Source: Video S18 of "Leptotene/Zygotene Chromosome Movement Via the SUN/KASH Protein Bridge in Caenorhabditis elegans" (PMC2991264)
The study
The authors film germline nuclei in early meiotic prophase (leptotene/zygotene, the gonad's "transition zone") in live adult hermaphrodites immobilised with levamisole. They track aggregates of the inner nuclear envelope protein SUN-1, used as markers of chromosome end attachment sites, in wild type and mutants.

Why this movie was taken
It belongs to a supplementary test of SUN-1 phosphorylation. The worms lack endogenous SUN-1 (sun-1(ok1282) deletion) and express SUN-1(S12E)::GFP, with serine 12 changed to glutamate, a substitution generally used to mimic phosphorylation. White signal is SUN-1(S12E)::GFP; chromatin is not stained. The three side-by-side panels are enlarged views of three independent nuclei from the distal part of the transition zone (the side nearer the mitotic zone); a companion movie covers the proximal part. Frames are maximum projections of 1 µm optical sections. The methods state one stack every 5 s for 15 min, but this file has 90 frames, so its interval or total duration is uncertain. No clock is printed. Scale bar 2 µm.

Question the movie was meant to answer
How do SUN-1(S12E)::GFP aggregates behave over time in distal transition-zone nuclei, in number, position, movement and contacts with one another?

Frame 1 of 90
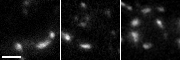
SUN-1(S12E)::GFP is concentrated in discrete patches in all three nuclei, so the phosphomimetic protein can form aggregates without endogenous SUN-1. In other work, SUN-1 spans the inner nuclear membrane and binds the KASH protein ZYG-12 between the two membranes. ZYG-12 recruits dynein, so microtubule forces outside the nucleus can pull on chromosome ends inside. In worms, one end of each chromosome carries a pairing centre that attaches here. In wild-type transition-zone nuclei, these attachments slide along the envelope, meet and separate, helping homologues find and test partners. Serine 12 lies in SUN-1's nucleoplasmic N-terminal region, so the experiment asks whether a constant mimic of phosphorylation there alters this behaviour.

The third nucleus shows the arrangement best, with about five or six patches ringing a dark interior, as expected for protein held at the nuclear rim. The first has a round focus and an elongated patch about 1.4 µm long, with another focus touching its end; the second has two bright patches and several fainter ones. The larger patches probably combine several attachment sites, since there are twelve chromosomes, but chromatin is unstained and projection can overlay patches at different depths. Movement cannot be judged yet.

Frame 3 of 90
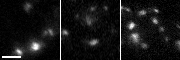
SUN-1(S12E) aggregates are mobile and change partners, so the phosphomimetic protein still allows attachment sites to be moved along the envelope. In the first nucleus the elongated patch contracts into a compact, bright mass by frame 2 and loses contact with the focus at its end, which then appears as two weaker foci. The outlying focus shifts away and back, ending closer to the mass.

In the second nucleus the two bright patches move apart, the larger by nearly 1 µm, which drift of the whole nucleus cannot explain. Its first two frames look identical, so its apparent initial stillness is not evidence of a pause. In the third, several patches shift together, partly perhaps by nuclear movement, while one elongated patch seems to resolve into a rounder patch and a small separate focus.

These rearrangements fit several attachment sites sharing a patch, probably pulled by dynein through ZYG-12, although projection could mimic some contacts.

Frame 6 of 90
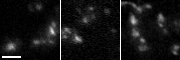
SUN-1(S12E) attachment sites both come apart and come together over this interval, supporting the idea that large patches are shared by several sites. In the first nucleus the compact mass stretches along the envelope, then resolves by frame 6 into a bright elongated patch with a smaller focus at its end and a chain of about three weaker foci. The bright patch lies over 2 µm from where the mass was, while the focus on the other side shifts the opposite way. Such divergence suggests different sites are pulled along different microtubules, rather than the nucleus simply turning.

In the second nucleus the separation seen earlier reverses: the large patch travels about 1.7 µm toward the one at the edge, nearly meeting it, while the two farthest foci barely move. In the third, foci line up into strings around the still-dark interior. Contacts are therefore reversible, although projection and movement between optical sections could blur or mimic some links.

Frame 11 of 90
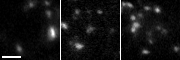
SUN-1(S12E) attachment sites keep exchanging partners, and neither gathering nor separation wins out: one nucleus gathers its sites while the other two pull theirs apart. In the first, the chain of weak foci blurs, curls up against the bright patch by frame 9 and shortens into one compact, brighter patch by frame 11. That brightening probably reflects pooling of SUN-1 already there, although depth changes could contribute.

In the second nucleus the two large patches close to about 0.8 µm by frame 9, then part to nearly 3 µm within two frames. A small focus stays beside the larger one at frame 10, perhaps a site transferred during the encounter. In the third, the strings break up, and an elongated patch splits into a bright focus and weaker ones about 2 µm away.

Brief contact followed by fast separation suggests opposing microtubule pulls overcoming weak links. Whether these contacts bring homologues together cannot be told without labelled chromosomes.

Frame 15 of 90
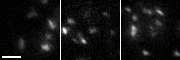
The pooled SUN-1(S12E) patch in the first nucleus does not last. By frame 12 it has dimmed and moved about 0.7 µm along the envelope, leaving a separate small focus behind. By frame 15 two small foci there seem to have joined into an elongated patch about 2.5 µm from the bright remnant, with a faint focus between them. Sites thus regroup with different partners soon after a merger.

The third nucleus shows a more persistent association: two neighbouring foci draw apart to about 1.1 µm at frame 14, then return to about 0.6 µm. This could reflect a link that resists pulling, or simply a chance re-encounter.

In the second nucleus the large patch barely moves until frame 14, then shifts about 0.7 µm with weaker foci strung beside it, while the central patch stays put. Motion is therefore intermittent and differs between sites, probably because microtubule engagement varies. The edge patch's near-absence until frame 15 may only mean that it left the crop.

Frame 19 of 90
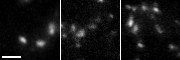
SUN-1(S12E) attachment sites continue to be regrouped. In the first nucleus, where the previous interval left scattered sites, they gather into three patches by frame 19. The weak focus between the two larger patches brightens at frame 16, then can no longer be resolved, so it probably joined one of them, although which one is unclear. Both outer patches end about 1.9 µm from the middle one, compared with roughly 2.5 µm before.

In the second nucleus, the edge patch stretches from about 0.7 to 1.1 µm by frame 18, then gives way to two weak foci. This fits opposing pulls breaking a shared patch, but motion during imaging or exit from the crop could explain it too.

In the third, the elongated patch rounds up, then resolves at frame 19 into two foci about 0.8 µm apart, while a nearby focus joins the row along the upper border. The two lower foci shift nearly 1 µm in parallel, probably through nuclear drift rather than independent pulling.

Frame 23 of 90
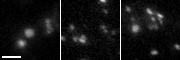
SUN-1(S12E) patches can be carried quickly into contact and then drawn apart. In the first nucleus, the middle patch first nears the right-hand one (about 1.5 µm at frame 20), then stretches at frame 21 with a tail pointing the opposite way. By frame 22 it has travelled about 1.8 µm in that direction and abuts the other patch, yet by frame 23 their centres are about 1.4 µm apart. The stretch probably reflects a pull on some sites before the rest follow. Meanwhile the abandoned patch resolves into a faint chain, either splitting or taking in sites left behind.

The third nucleus's persistent pair now fuses into one round patch by frame 21 and remains together, favouring a lasting link over chance re-encounter. Its upper foci gather into a tight cluster. The lower two shift unequally (about 1.6 versus 0.6 µm), so nuclear drift alone no longer explains their motion.

In the second nucleus, the central patch compacts at frame 20, then resolves into neighbouring foci.

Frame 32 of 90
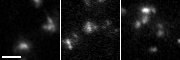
SUN-1(S12E) attachment sites in all three nuclei still move and regroup, with no lasting gathering. In the second nucleus, the edge patch enters as a stretched rod about 1.2 µm long at frame 27 and is compact by frame 28; the central patch also rounds up and is bright by frame 29. These patches do not merge: their gap widens from about 1.3 to 2.6 µm by frame 32 as the central one joins weaker foci ahead of it, leaving a faint focus behind. Stretching then rounding suggests a pull that later eases.

In the first nucleus, one of the two patches that had just parted jumps about 1.6 µm away at frame 24, while the chain beside it hardly moves. A patch near the upper edge sends a thin strand toward a small focus at frame 27, probably a link under tension. By frame 32 a separate three-pronged patch has assembled nearby.

In the third, two upper foci fuse. The lower focus sweeps about 1 µm sideways in frames 29–31 and then comes halfway back, while the upper foci move far less, so it is being pulled separately. The fused pair becomes two-lobed by frame 25, and two foci lie about 1 µm apart there by frame 29. If these are the original partners, my case for a lasting link is weakened.

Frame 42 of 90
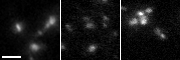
SUN-1(S12E) attachment sites make long trips, and contact brings different outcomes. In the first nucleus, an upper patch travels about 3 µm along an arc between frames 35 and 40, as expected for sites carried along the curved envelope. Meanwhile a small focus closes on the right-hand patch and joins it by frame 36. The patch becomes two-lobed at frame 40 and is drawn into a 1.8 µm string by frame 42, probably stretched by opposing pulls.

In the second nucleus, a focus, perhaps shed by the central patch, approaches the edge patch to about 1.3 µm at frame 36, then turns back to the central focus by frame 38. By frame 39 a bright patch again lies about 1.6 µm below, so this site probably shuttles between neighbours without merging for long. A central focus hardly moves meanwhile.

In the third, the lower focus apparently travels to the right-hand rod, their gap falling from about 2.5 to 0.7 µm. The upper foci stay grouped while an elongated patch resolves into two, so my "no lasting gathering" was too broad: a neighbourhood can persist while its internal contacts change.

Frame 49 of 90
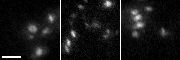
SUN-1(S12E) attachment sites trade one neighbourhood for another, most clearly in the third nucleus. The pair that had just come together is about 1.4 µm apart again by frame 43, and one focus then moves steadily away until the gap nears 3 µm. It ends about 1 µm from the upper group, whose members had packed into one mass by frames 43–45 before reopening as a row. A group can therefore compact, loosen and probably take in a new site.

In the first nucleus, the string shortens into a compact patch by frame 45, apparently leaving a small focus behind. The patch is two-lobed at frame 47, and its parts lie about 1.5 µm apart by frame 49. This fits tension easing, then returning, probably as dynein engagement changes.

In the second nucleus, the lower patch drifts slowly until frame 45, then moves about 0.7 µm toward the edge patch at frame 46. By frame 47 it has probably travelled a further 1.3 µm to become one of a line of bright foci there, although a focus entering from the edge leaves the identities uncertain. The central signal becomes diffuse, through dispersal or a change in depth.

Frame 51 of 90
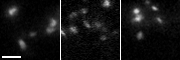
Attachment sites in one nucleus are being moved at very different rates, which fits separate microtubule pulls better than whole-nucleus rotation. In the first nucleus, the large rounded SUN-1(S12E) patch apparently travels about 2.3 µm between frames 49 and 50, then shifts only about 0.5 µm. The lower patch advances about 1 µm in each frame, bending and elongating as it goes, while the weak focus between them moves slightly and turns back. The long jump assumes that this is the same patch. The two parts that had separated on the right close from 1.4 to 0.8 µm and touch again, so their split was reversible.

In the third nucleus, two members of the upper row merge, probably pooling their sites. The newcomer instead ends about 1.8 µm from the nearest row member, so my suggestion that the group had taken it in now looks wrong. Two outlying foci approach from 2.9 to 1.3 µm.

In the second nucleus, the line of bright foci breaks up; some may have left the crop.

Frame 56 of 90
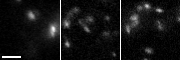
SUN-1(S12E) attachment sites keep shuttling independently and changing partners, most clearly in the third nucleus. Its lowest focus travels about 2 µm by frame 53, stalls for a frame, then turns back along a different path, while the upper-right focus hardly moves. Such a stall and reversal suggests that dynein engagement was lost and then regained on another microtubule. Another focus joins the upper member of the row, forming a bar at frame 55, but they are about 0.75 µm apart at frame 56. The merged mass below is drawn into a 1.6 µm string, probably including a small focus that approached from outside.

In the first nucleus, the right-hand pair parts at frame 52, then recombines and apparently takes in the weak middle focus, becoming brighter. The lower patch blurs and disappears, which could mean dispersal or movement out of the imaged depth.

In the second nucleus, the two left-hand patches close to about 1.1 µm, then part to over 2 µm without fusing.

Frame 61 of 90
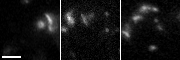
SUN-1(S12E) attachment sites come close without visibly fusing. In the first nucleus, the upper patch travels over 1 µm between frames 56 and 57, then closes to about 1 µm, centre to centre, from the right-hand patch and stays beside it as a separate, rounded body. Either proximity is not enough to join sites, or the rounded patch lies on another part of the curved envelope and only looks close in projection. Meanwhile the right-hand patch stretches into a rod about 1.8 µm long, resolves into two at frame 60 and is continuous again at frame 61. Its sites therefore seem linked while being pulled along the envelope, although projection could bridge a gap.

In the second nucleus, the lower-left patch climbs about 1.4 µm, touches the larger patch by frame 59 and separates again by frame 61. The larger patch had brightened as its diffuse arm drew in, probably by pooling SUN-1.

In the third, the upper-right focus joins the upper group by frame 58, forming a bar that is two-lobed by frame 61. The string below resolves into two patches, which end nearly 2 µm apart, while the lowest focus hardly moves.

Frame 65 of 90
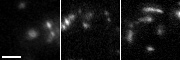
SUN-1(S12E) patches that looked close together now resolve differently, so closeness in projection does not predict association. In the first nucleus, the rounded patch that stayed beside the rod without fusing moves off, its gap widening from about 1 to 2 µm. The rod shortens at frame 62, then resolves into two foci that keep about 1 µm apart through frame 65, perhaps because a link holds them or because the pulls balance.

In the third nucleus, all the foci jump together at frame 62 and largely return by frame 63, so that step is nuclear or sample motion. The upper bar's internal change is not: its two lobes pack into one bright patch by frame 64, then extend into a rod about 2 µm long. The row below also lengthens, as expected if dynein pulls shared sites along the envelope, while the lowest focus stays compact.

In the second nucleus, the large patch compacts, then forms a chain at frame 65 that reaches the edge patch; meanwhile a central focus condenses from diffuse signal, or comes into better focus.

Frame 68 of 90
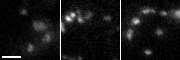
SUN-1(S12E) attachment sites pulled into extended patches now come apart into compact foci, consistent with links giving way under opposing pulls. In the third nucleus, the 2 µm upper rod breaks by frame 66 into a round focus and a shorter rod. The focus then appears as two joined lobes, while the shorter rod rounds up as if tension had eased. Below, the row packs into one bright patch and travels about 1.5 µm along the envelope by frame 67, probably absorbing a weak focus in its path. The lowest focus moves far less.

In the first nucleus, the pair I thought might be linked or balanced keeps its spacing no longer. Its sites stretch and split at frame 66, then regroup by frame 67 as a round patch and a lower bar, although which site went where is unclear. All three patches blur at frame 68, probably through motion or focus.

In the second nucleus, the central focus moves about 1 µm toward the chain, stopping about 0.8 µm from its nearest member, while the chain's edge patch separates.

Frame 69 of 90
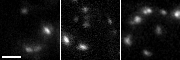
SUN-1(S12E) attachment sites are still being pulled independently, most reliably shown in the third nucleus. The left-hand patch slides about 0.6 µm down the envelope while its upper neighbour shifts slightly the other way, widening their gap from about 1.6 to 2.5 µm. The other foci move about 0.3 µm or less, so nuclear drift cannot account for this. A faint tail remains on the upper patch, perhaps from sites dragged toward the departing one. The upper bar draws in its extension and becomes two close lobes, as if tension had eased.

In the first nucleus, the blurred signal sharpens into one bright patch, with two touching foci below. Either the two right-hand patches merged and the lower one split, or one moved on and the other travelled about 1.5 µm to the lower patch.

The second nucleus says nothing about this moment. Its chain is replaced by an arrangement almost identical to that of frames 1–2, with the same edge patch, lower patch and weak upper foci, so this image is most likely out of sequence. The chain's apparent disappearance should not be read as dispersal or movement.

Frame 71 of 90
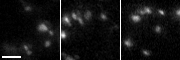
SUN-1(S12E) attachment sites in the first nucleus separate and are redistributed along the envelope, while those in the third nearly rest. In the first, the bright patch dims and stretches to about 1.4 µm at frame 70 with a small focus beyond its end, then rounds up at frame 71, the focus still beside it. This fits a pull that frees one site before tension eases. Below, the touching foci part: one travels about 1.4 µm in two steps up toward the large patch, while the other resolves into two foci that stay about 0.7 µm apart.

In the third nucleus, shifts are mostly 0.3 µm or less and the gap opened at frame 69 persists, so the left-hand patch has not returned.

In the second nucleus, frame 70 carries straight on from frame 68, which confirms that the frame between was out of sequence. The upper row keeps its place and the edge patch has slid only about 0.6 µm further from it. Within the row, a broad cluster then resolves into two foci about 0.9 µm apart, so neighbouring sites that looked joined remain separable.

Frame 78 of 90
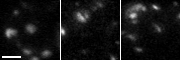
SUN-1(S12E) attachment sites gather in the second nucleus while they are spread out and exchanged in the others. The second nucleus's upper row, nearly 4 µm long, draws together over frames 75–78. By frame 78 most of its members lie in one cluster about 1.5 µm wide, with distinct parallel bands inside it, so the sites are probably packed rather than fully merged. The edge patch stays apart.

In the first nucleus, the large patch stretches by frame 73. A faint focus appears over 2 µm away at frame 74, and by frame 75 a bright patch stands there while the large one has dimmed to a rod. The new patch gains about three times as much signal as the large one loses, so transfer of sites cannot supply it all; most probably came from another depth or from outside the crop. The rod then rounds up, as if tension eased or its face turned toward the viewer, yet the two remain over 2 µm apart.

In the third, the left-hand patch I said had not returned stretches, then climbs back to within about 1.5 µm of the upper group by frame 76. It retreats to over 2 µm, dimmer, so some sites may have transferred. A shared shift of several other foci at frame 78 is probably nuclear motion.

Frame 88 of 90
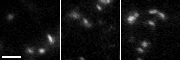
SUN-1(S12E) attachment sites trade partners most clearly in the third nucleus. A member of the upper group pulls away, its gap from the left-hand mass widening from about 1.5 µm at frame 80 to 2.4 µm, while its gap from the right-hand focus closes. By frame 88 those two touch end to end along an arc, as expected for sites drawn along the curved envelope. The patch that had climbed and retreated settles beside the nearly stationary lowest focus by frame 80; they stay about 1 µm apart or less without visibly fusing.

In the second nucleus, the cluster opens by frame 80 into weaker groups, supporting packing rather than full merger.

In the first, two lower patches touch at frames 82–83 and part by frame 85. The round patch persists through frame 86, then moves about 1 µm and becomes narrower and brighter at frame 87, and moves a further 1.3 µm to appear as a bright rod at frame 88. These steps and its similar total signal suggest one patch carried from a face-on position to the nuclear rim, seen edge-on there. Some rounding and stretching I credited to tension may therefore reflect viewing angle.

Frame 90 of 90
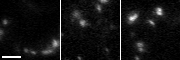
SUN-1(S12E) attachment sites are still moving and exchanging contacts as the movie ends. In the third nucleus, the two foci that had met end to end swing side by side and pack into one compact, two-lobed body, their spacing falling from about 1 to 0.3 µm. A small rod nearby hardly moves, so this is not nuclear drift. The lower pair draws apart slightly, then closes to about 0.5 µm and touches, its closest approach since frame 88.

In the first nucleus, the lower-left patch resolves into two foci, while the patch beside it stretches to about 1.1 µm along the rim and reaches the bright patch by frame 90. This is probably dynein pulling linked sites along the curved envelope. In the second, an extended patch rounds up as its tail fades.

Across the movie, the phosphomimetic protein forms mobile patches that merge and split reversibly, without final gathering. Whether this differs from wild type, or brings homologues together, needs the control movies and labelled chromosomes.

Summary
SUN-1 spans the inner nuclear membrane. From other work, it binds ZYG-12, which links to dynein, so microtubule forces outside the nucleus can move chromosome ends attached inside; depleting dynein reduces SUN-1 patch movement (PMC3649994). In wild type, S12 is phosphorylated only on SUN-1 in these patches, by PLK-2 (PMC3591285). Here SUN-1(S12E)::GFP, without endogenous SUN-1, forms discrete patches at frame 1 and keeps them through frame 90. At the stated 5 s interval the movie would last about 7.5 min, but that timing is uncertain. In the second nucleus, frames 1 and 2 are identical and frame 69 is out of sequence.

Throughout, patches slide, meet, stretch, split and regroup. In the first nucleus, a compact mass resolves into a bright patch and a chain by frame 6, pools again by frame 11 and scatters by frame 15. One patch travels about 3 µm along an arc in frames 35–40. In the third, a 2 µm rod breaks by frame 66. In the second, a row gathers into a cluster by frame 78 and opens by frame 80. Neighbouring patches move unequally, so nuclear drift alone cannot explain the motion. Dynein pulling is the probable cause, but was not imaged.

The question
The movie answers most of it. Each nucleus usually shows about three to eight resolvable patches, fewer than the twelve chromosomes, so some probably contain several attachment sites. The number fluctuates without settling into one final aggregate. In the third nucleus, patches often ring a dark interior (frames 1, 68), consistent with the envelope. They move intermittently and independently (frames 49–51, third nucleus at 69). Contacts are reversible: patches merge and split (frames 6–15, 58–68), and new contacts still form at the end (frames 88–90). Some look close without fusing (frames 57–61), though projection may hide a gap in depth.

The study's wild-type movie shows similarly mobile, merging and splitting patches: in both, the pattern is largely replaced within about five frames. In the SUN-1(G311V) movie it barely changes. S12E therefore leaves movement and exchange broadly like wild type; small differences in speed cannot be judged from three nuclei each in projection. Whether contacts involve homologues remains unanswered. Later single-copy S12E worms were nearly normal, and stronger effects in earlier lines were attributed to reduced SUN-1 (PMC3591285).

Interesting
1. Sites can pack without fully merging. The second nucleus's cluster keeps parallel bands at frame 78 and opens by frame 80, perhaps because each site retains its own SUN-1 assembly. Confidence is moderate, since depth can mimic packing. Super-resolution imaging with labelled pairing-centre proteins would test it.

2. Mobility differs within one nucleus and over time. The third nucleus's lowest focus hardly moves in frames 58–60, and again near frame 80, while others travel; yet a low focus sweeps about 1 µm in frames 29–31 and goes about 2 µm by frame 53. Dynein engagement may therefore switch on and off. Confidence is moderate for the difference, low for the cause. Imaging SUN-1 together with dynein and microtubules would test it.

3. Patches stretch into rods before splitting or rounding up (third nucleus, frames 64–66; first, frames 42–49), suggesting linked sites under tension. Confidence is low to moderate, because a round patch carried to the rim can look like a rod, as probably happens in the first nucleus at frames 86–88. Faster three-dimensional imaging with labelled chromosome ends, with and without dynein, would separate these.

